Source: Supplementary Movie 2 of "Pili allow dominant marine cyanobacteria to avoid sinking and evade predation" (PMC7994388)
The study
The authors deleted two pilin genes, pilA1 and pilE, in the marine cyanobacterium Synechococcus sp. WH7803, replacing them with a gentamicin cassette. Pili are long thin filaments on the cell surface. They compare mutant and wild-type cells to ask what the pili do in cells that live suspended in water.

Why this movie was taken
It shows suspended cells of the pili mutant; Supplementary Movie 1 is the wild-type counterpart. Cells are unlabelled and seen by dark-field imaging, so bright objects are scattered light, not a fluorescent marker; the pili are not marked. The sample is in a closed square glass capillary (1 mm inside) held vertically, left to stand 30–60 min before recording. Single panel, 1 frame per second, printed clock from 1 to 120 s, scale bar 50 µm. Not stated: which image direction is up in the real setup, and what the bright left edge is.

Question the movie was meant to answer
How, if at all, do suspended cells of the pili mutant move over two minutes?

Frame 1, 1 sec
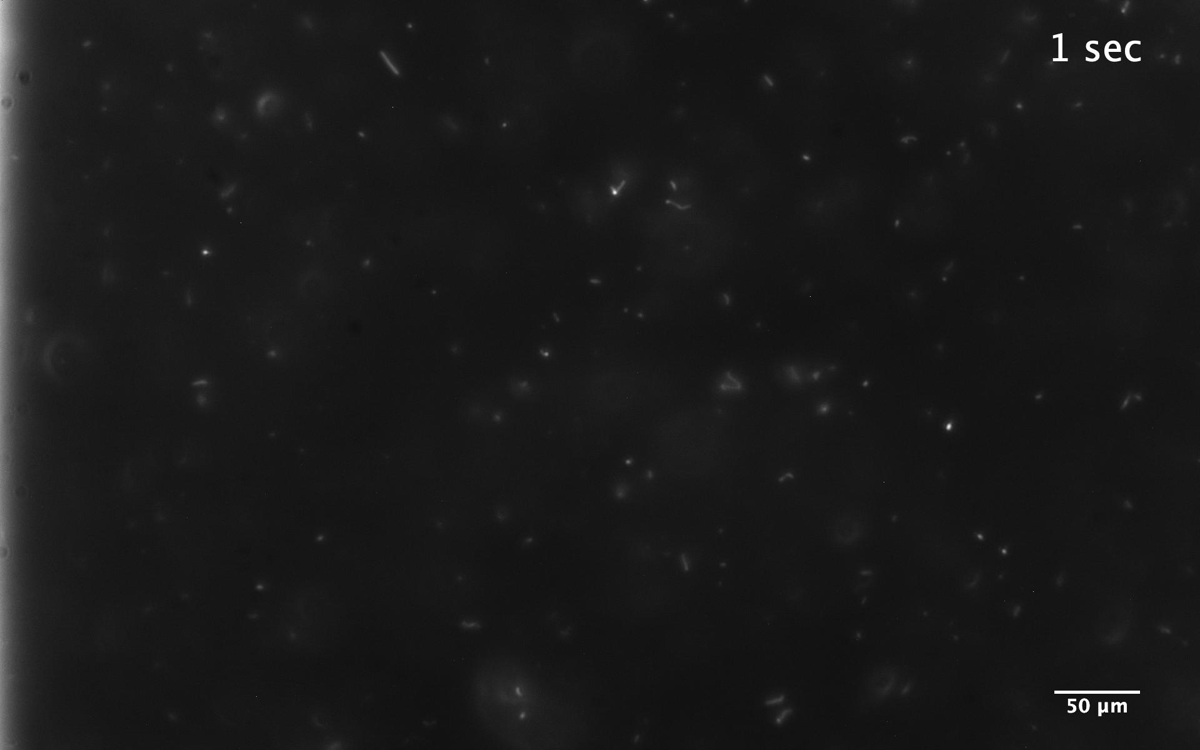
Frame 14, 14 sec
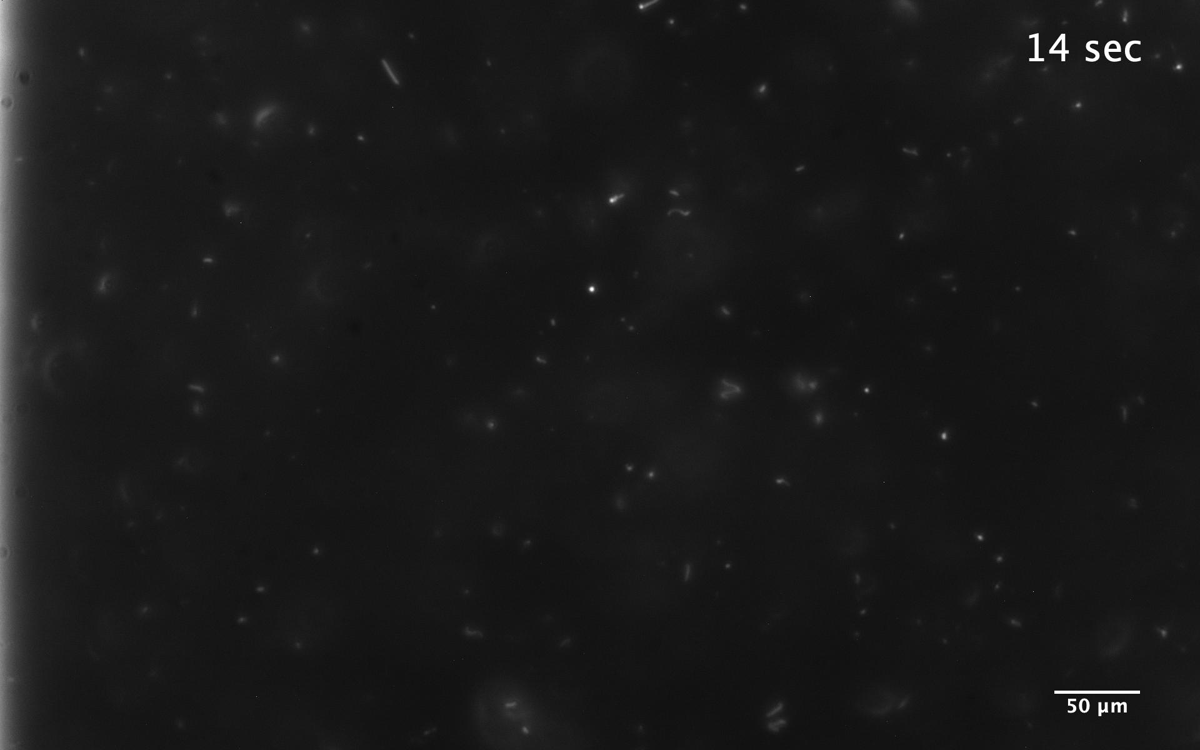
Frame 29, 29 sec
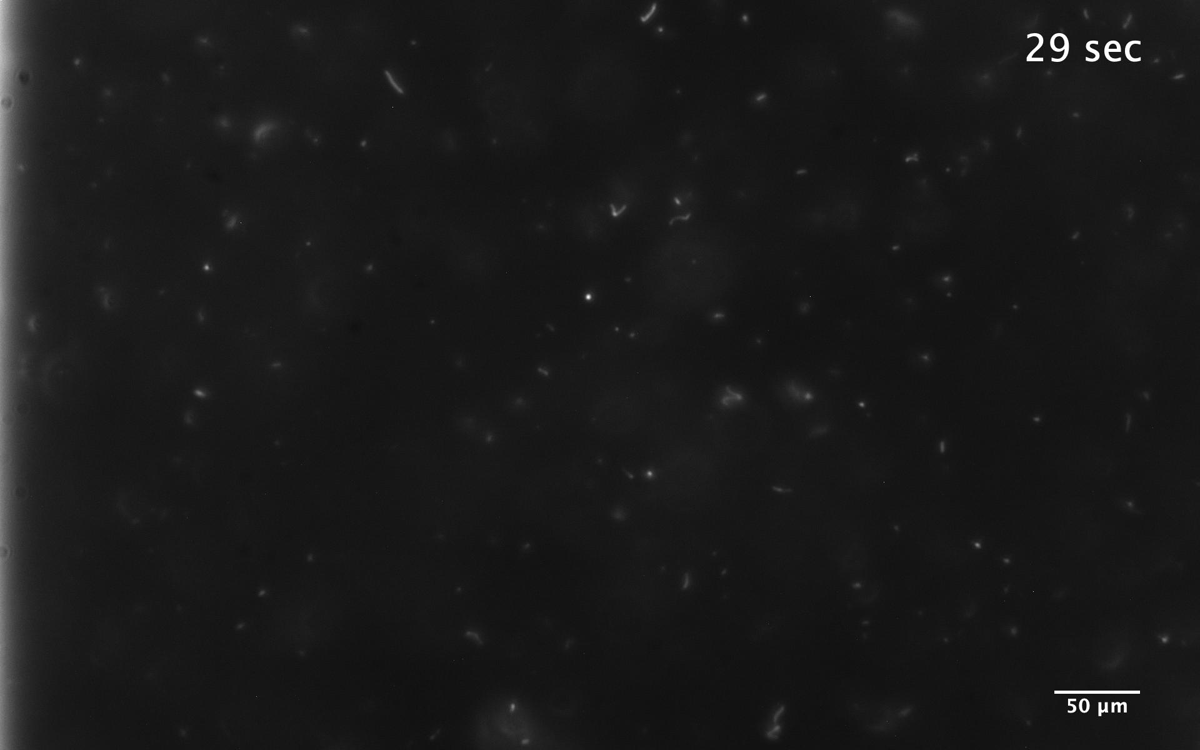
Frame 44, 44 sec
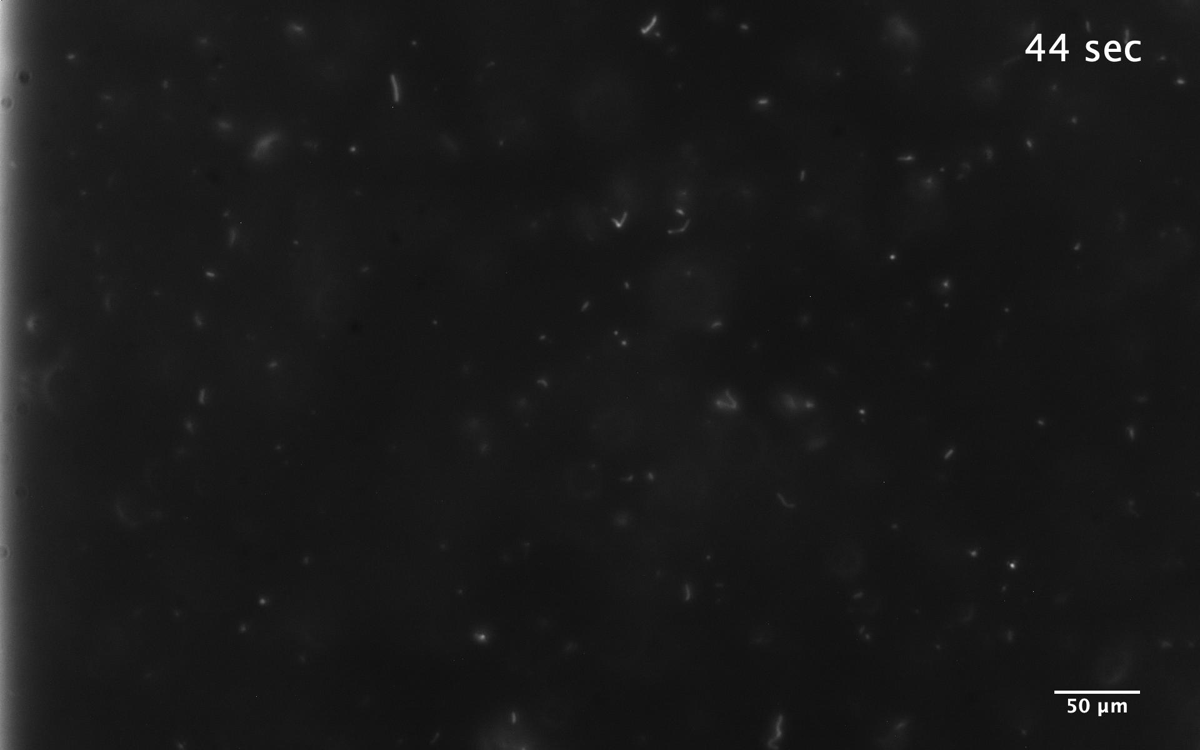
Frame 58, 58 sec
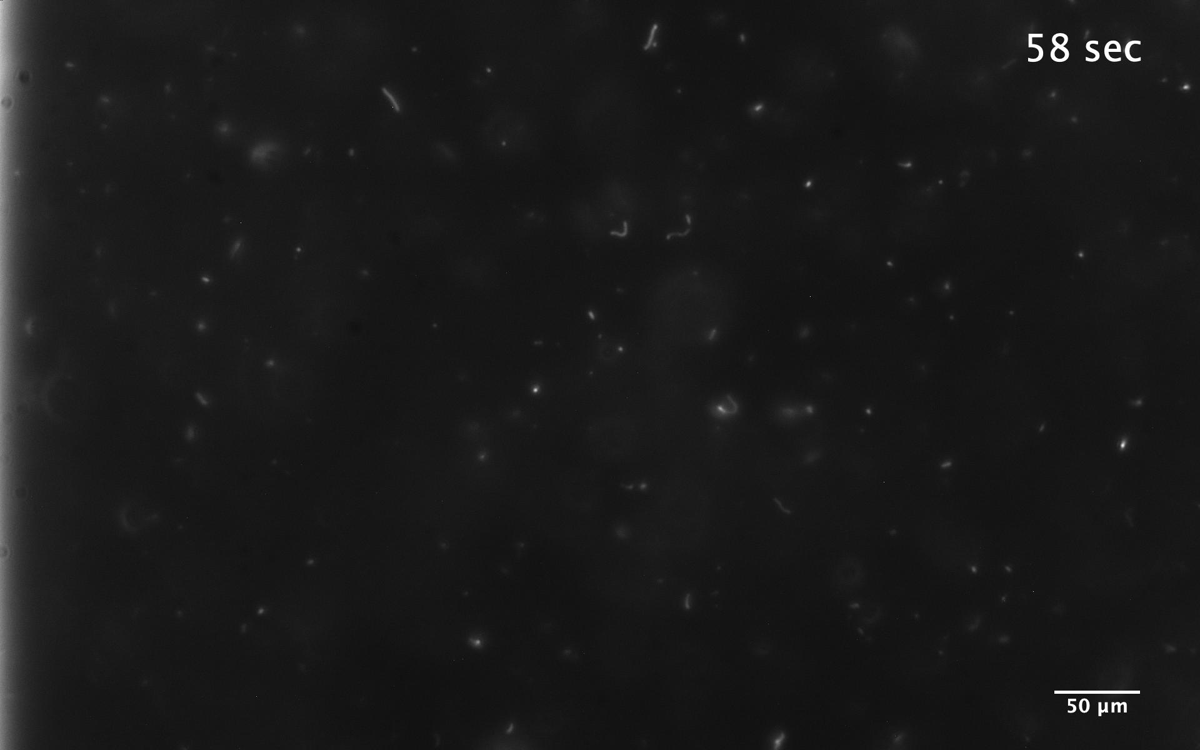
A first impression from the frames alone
The fastest body may be out of focus: a broad halo outruns the in-focus cells. Followed by eye on the contact sheets, this halo travels roughly 80 µm in two minutes, about 0.7 µm/s. The long rod covers about 47 µm and the tracked median is 0.23 µm/s. A faint compact point starts near the halo's centre but is left at its upper edge by about 62-65 s, so the difference shows within the frames. Two other diffuse bodies, one left of the long rod and one at the upper right, also seem faster than the median, at about 0.5 µm/s. A faint ring nearer the bright edge is much slower, so halos do not all share one speed. The halo could be a large aggregate outside the focal plane, which would qualify my statement that the suspension shows no clear aggregates. It could also be a body in a faster layer of water, which would mean flow that varies with depth. My notes sampled mainly sharp bodies and so may have missed the population that best separates sinking from flow.

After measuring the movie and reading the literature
One blurred body sinks fastest; cause unsettled
In a film of bacteria lacking pili, one large out-of-focus body falls about twice as fast as the sharp cells around it; it may be a clump or debris sinking by its size, but faster-moving water at its depth cannot be ruled out.

The cause of this finding could not be tested: there is no depth calibration, bead control or second mutant field. What is seen is one body in one movie. A broad, faint disc falls at 0.73-0.75 µm/s, measured on its upper and lower edges separately, and stays about 40 µm across for two minutes. None of 66 sharp tracks exceeds 0.53 µm/s, and their median is 0.31. The kymograph is a single band, so this is one body, although a smaller ring joins its lower rim after about a minute. The point first seen in its centre is a separate, slower body in projection. The first reader's observation stands, except that the ring near the bright edge is not especially slow, about 0.35 µm/s by eye.

Blurred bodies in general are not faster; speed is unrelated to blur (rho 0.01). Strongly blurred objects are visible only if they scatter much light, so they are a sample biased towards large ones (inference).

Size is the slightly favoured cause, at about 50%. Before the merger the disc scatters about 14 times as much as the median sharp body, and brighter sharp bodies sink faster in the mutant (n=31 and n=22). But the evidence is mixed. Of eight other bright bodies, seven move at only 0.27-0.42 µm/s and one at 0.54. The relation with brightness is not significant among diffuse bodies and explains 13% of the overall spread; wild type has a similar slope. The disc jitters less than most cells over 3-12 s, but a fair simulation shows that single-cell diffusion would give such values in 10-34% of runs at all but the shortest lag. I withdraw jitter as support.

Flow that varies with depth remains open, at about 40%. Mutant cells fall faster mid-field than at the sides, and wild-type cells drift up on one side and down on the other. Convection of this form is known in a settling column. The excess of about 0.4 µm/s is larger than nearly all wild-type drift, but that does not exclude it.

The paper does not report the body. Its Methods track features chosen by shape and intensity, and Figs 4, S3, S4 and S6 do not show or test it. A reviewer had raised aggregation, and the authors replied that none was seen. Picocyanobacterial aggregates are known. One unidentified body does not challenge the paper's conclusion: the sharp cells sink without it.

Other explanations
1. Faster water at the body's depth: about 40%. FOR: mutant in-focus cells descend faster mid-field than at the sides (0.317, n=39, vs 0.271 µm/s, n=27, p=0.02; peak x about 671), and halo A, ring C and a blur at 0.57 all lie at x 600-700; wild-type cells drift up on the left and middle and down on the right (-0.05 to +0.07; rho 0.32, p=0.0003, n=121), which I infer to be circulation. AGAINST: the excess needed, about 0.4 µm/s, exceeds nearly all wild-type drifts; the curvature with x is not significant when all bodies are pooled (t=-1.4); fast diffuse bodies also lie at x 265 and 900; 8 of 11 strongly blurred tracks go 0.05-0.43, some possibly fixed glare. Depth and side of focus are unknown, so none of this excludes it. Size and flow may both act.
2. Several halos in turn, or tracking artefact: about 3%. Parallel edges and one continuous band speak against it; the late merger with a small ring is real.
3. Stage or optical drift: about 1%; bodies in the same frames differ in speed.
4. Diffusion of one ordinary cell: below 1% for the speed; the spread of a 115 s mean is 0.054 µm/s at D=0.17 against an excess of about 0.4.
Remaining few percent: other causes. Debris versus cell clump cannot be separated.

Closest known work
Nearest: PMC10846949 (opened, passages): PIV in a square settling column finds convection with descending core and rising walls that biases sinking speeds. Same confounder; larger column, faster flows, no cyanobacteria.
PMC6700329 (opened, passages): Synechococcus cultures form suspended 5-60 µm aggregates and larger sinking ones. Same candidate body; no pili mutant, small ones not tracked.
PMC7994388 (source, opened): same strain and movie; mean sinking, aggregates denied.
PMC13630569 (opened, passages): sinking of Baltic picocyanobacteria linked to aggregation, field data.
Abstract openings only: PMC4557086 (ring size gives depth), PMC6755745 and PMC7690835 (pili and flocs in other cyanobacteria).
Left as new: only that one out-of-focus body in this mutant movie outruns every sharp body tracked.

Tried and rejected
Jitter as proof of a large body: withdrawn after the fair control (a check replaces). Bright diffuse median 0.47 (n=15 tracks): not used, because some tracks are repeats of one body; hand-tracked bodies in a check replace it. Blur itself predicting speed: rejected (rho 0.01). Wider spread of diffuse speeds: borderline only (Levene p=0.057 mutant, 0.066 wild type). Halo B wandered sideways, speed not used. Disc filter and ring fit for halo A: biased by neighbours or noisy, edge tracks preferred. Depth from blur diameter: not attempted, aperture and side of focus not given. Stokes sizing: density unknown.

